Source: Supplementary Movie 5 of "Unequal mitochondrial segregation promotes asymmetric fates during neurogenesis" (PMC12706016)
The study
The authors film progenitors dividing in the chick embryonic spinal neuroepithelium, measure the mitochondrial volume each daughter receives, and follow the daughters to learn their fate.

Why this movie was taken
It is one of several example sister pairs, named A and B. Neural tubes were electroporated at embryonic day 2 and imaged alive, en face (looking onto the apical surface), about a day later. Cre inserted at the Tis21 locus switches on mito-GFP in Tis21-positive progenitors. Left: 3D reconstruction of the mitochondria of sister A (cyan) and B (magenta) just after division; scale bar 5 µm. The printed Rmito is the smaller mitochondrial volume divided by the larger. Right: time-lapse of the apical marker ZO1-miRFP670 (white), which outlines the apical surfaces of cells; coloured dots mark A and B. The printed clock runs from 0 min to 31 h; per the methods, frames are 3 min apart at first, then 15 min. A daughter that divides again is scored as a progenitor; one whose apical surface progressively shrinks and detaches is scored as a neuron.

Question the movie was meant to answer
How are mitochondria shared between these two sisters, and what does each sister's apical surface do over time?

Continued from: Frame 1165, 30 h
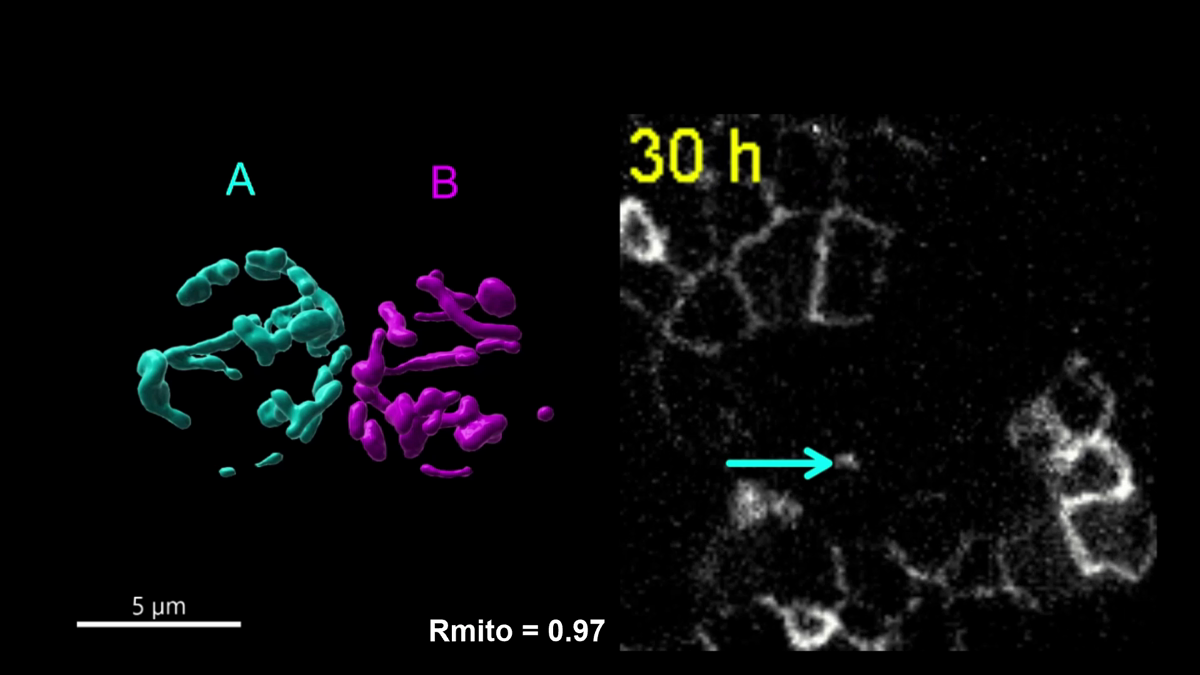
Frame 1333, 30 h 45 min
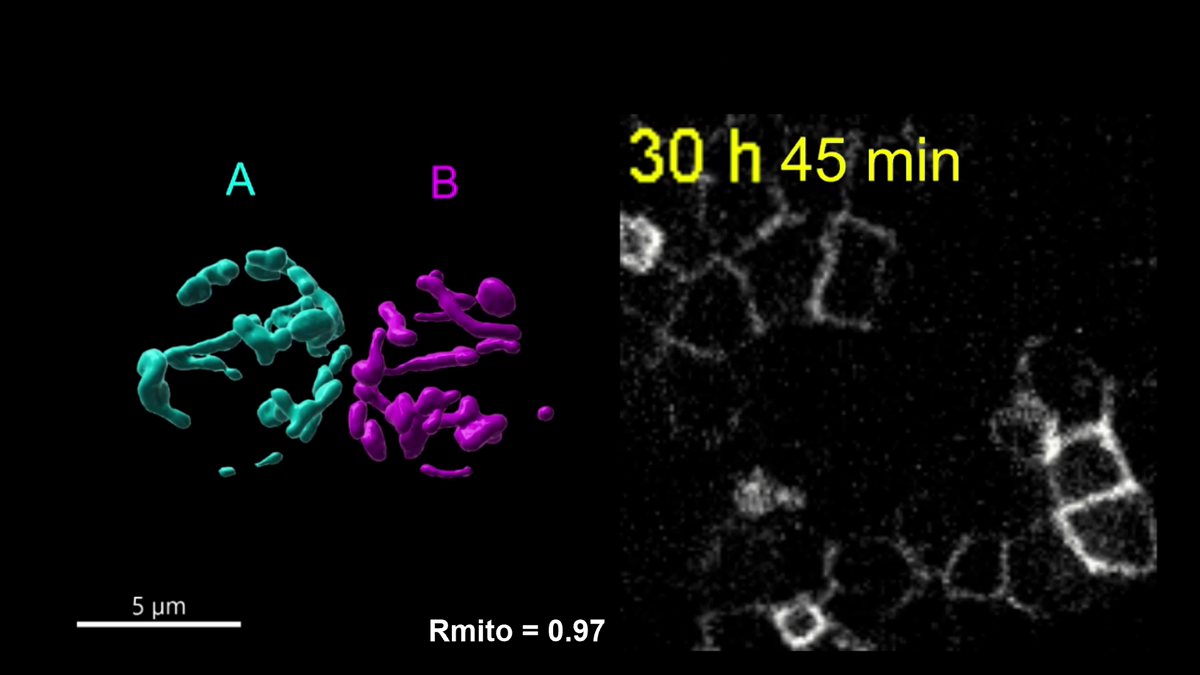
Sister A completes its withdrawal, and the authors score it as a neuron at 30 h 15 min. Its last ZO1 speck, faint but visible at 30 h, is gone by 30 h 15 min and does not return by 30 h 45 min. Junctions of the lower and dense clusters stay outlined throughout, so a general loss of focus is unlikely; A's remaining apical attachment was probably dismantled or drawn below the imaged plane. Like B, A constricted slowly and lost its final ZO1 more quickly, but about six hours later.

The pair's answer is therefore near-equal mitochondrial inheritance (Rmito 0.97) followed by two neurons, with apical faces that fluctuated for hours before closing. Equal shares did not impose equal timing, and one pair cannot show that they caused the shared fate.

In the dense cluster, the two faces separated by the new border stay anchored, and the smaller one opens into a four-sided outline, so neighbours keep remodelling the surface the sisters have left.

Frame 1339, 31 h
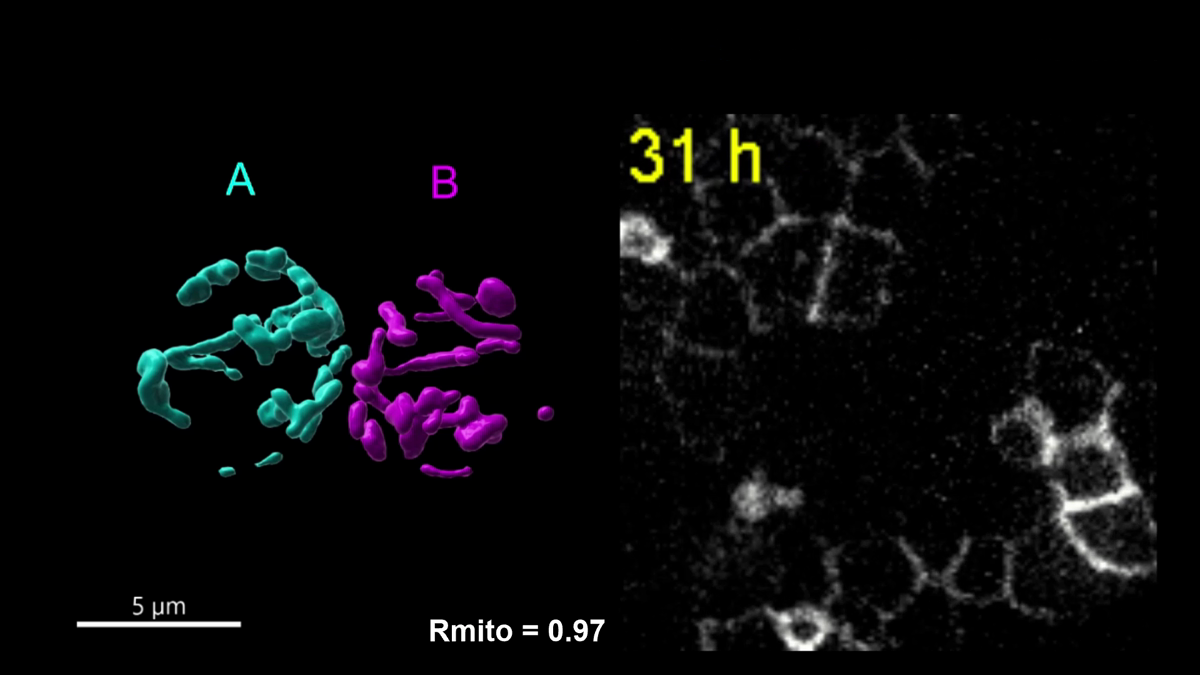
The sisters' withdrawal holds: no ZO1 outline or marked point returns for A or B by 31 h, 45 min after A was scored as a neuron. Bright junctions elsewhere make general signal loss an unlikely explanation. A compact, hazy ZO1-positive body persists between the upper and lower clusters, but it is unmarked and encloses no clear opening, so it cannot be identified as remaining attachment of either sister.

The cells that stay continue to adjust their contacts. In the upper group, a thick, bent border between two faces becomes thin and straight, and their outer edges form a more continuous arch, as expected if tension is redistributed, though one frame cannot exclude refocusing. Beside the dense cluster, a haze-filled small face becomes an open ring. The border from the earlier division stays strong, so those presumed daughters remain joined at the surface while A and B, with nearly equal mitochondrial shares, have both left it.

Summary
Spinal progenitors divide at the apical surface, where junction belts containing ZO1 hold each daughter to its neighbours. A daughter becoming a neuron shrinks that belt and leaves. Here a Tis21-positive mother gives A and B separate mitochondrial sets of nearly equal volume (Rmito 0.97). By about 2 h the sisters have built a smooth shared junction and hold small, anchored faces. For the next 14 h their faces fluctuate: A matches B at about 3 h 15 min, B has more than twice A's area at 6 h and again around 10 h 30 min, then contracts until the two are similar at 15 h 30 min. From about 16 h 30 min both constrict without reopening, probably by actomyosin contraction, losing more than half their area by 17 h 45 min and forming one dense ZO1 body by 20 h and a spot by 22 h 30 min. B is scored as a neuron at 24 h 15 min. A keeps a ZO1 point until 30 h and is scored at 30 h 15 min. Neither returns by 31 h. Meanwhile one neighbour closes and leaves by 19 h 45 min and another apparently divides around 23 h, so the surface still loses and gains cells around the pair.

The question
The sisters share mitochondria almost equally, and both eventually close their apical surfaces and leave, the pattern scored as neuronal. For this pair the movie answers clearly. The 0 min frames show two separate mitochondrial sets and the printed ratio; 16 h 30 min to 22 h 30 min show joint constriction; 24 h 15 min and 30 h 15 min show B's and A's exits; 31 h confirms neither outline returns. Crowding of the two ZO1 spots makes B's exact detachment less certain than A's. Neuronal identity rests on surface behaviour, without a neuronal marker. Equal sharing does not by itself mean neurons: in the study's companion movie of a proliferative pair (Rmito 0.91) both sisters divide again, while in its asymmetric pair (Rmito 0.61) one divides and one leaves. Near-equal shares therefore go with matching fates in these examples, but single pairs cannot show cause, and later mitochondria were not shown.

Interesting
1. The sisters begin sustained constriction together but leave six hours apart. They may share a commitment signal yet release their junctions independently. The delay is clear; its cause is a guess. Compare exit intervals across many neuron–neuron pairs, with myosin and N-cadherin reporters, and cut the shared junction by laser.

2. Both faces shrink and reopen repeatedly before the final closure, so early apical size predicted little here. Chick spinal neuroepithelial cells in interphase also show pulsed changes in apical area (PMC10570144), so the swings need not concern fate; pull from neighbours or nuclear movement could add to them. I am fairly confident of the swings, less so of their source. Segment face areas with a fully labelled membrane, track nuclei, and test recoil after ablation.

3. ZO1 disappears quickly after slow constriction: B's bright spot loses about half its signal between 24 h and 24 h 15 min, and A's last speck goes between 30 h and 30 h 15 min. In chick neural tube, prospective neurons shrink their apical surface first and lower N-cadherin only later (PMC5945229), and newborn neurons can shed their apical tip by abscission (PMC5653239, PMC7252506); withdrawal below the focal plane is equally possible here. Side-view imaging with membrane and cilium markers would distinguish them.

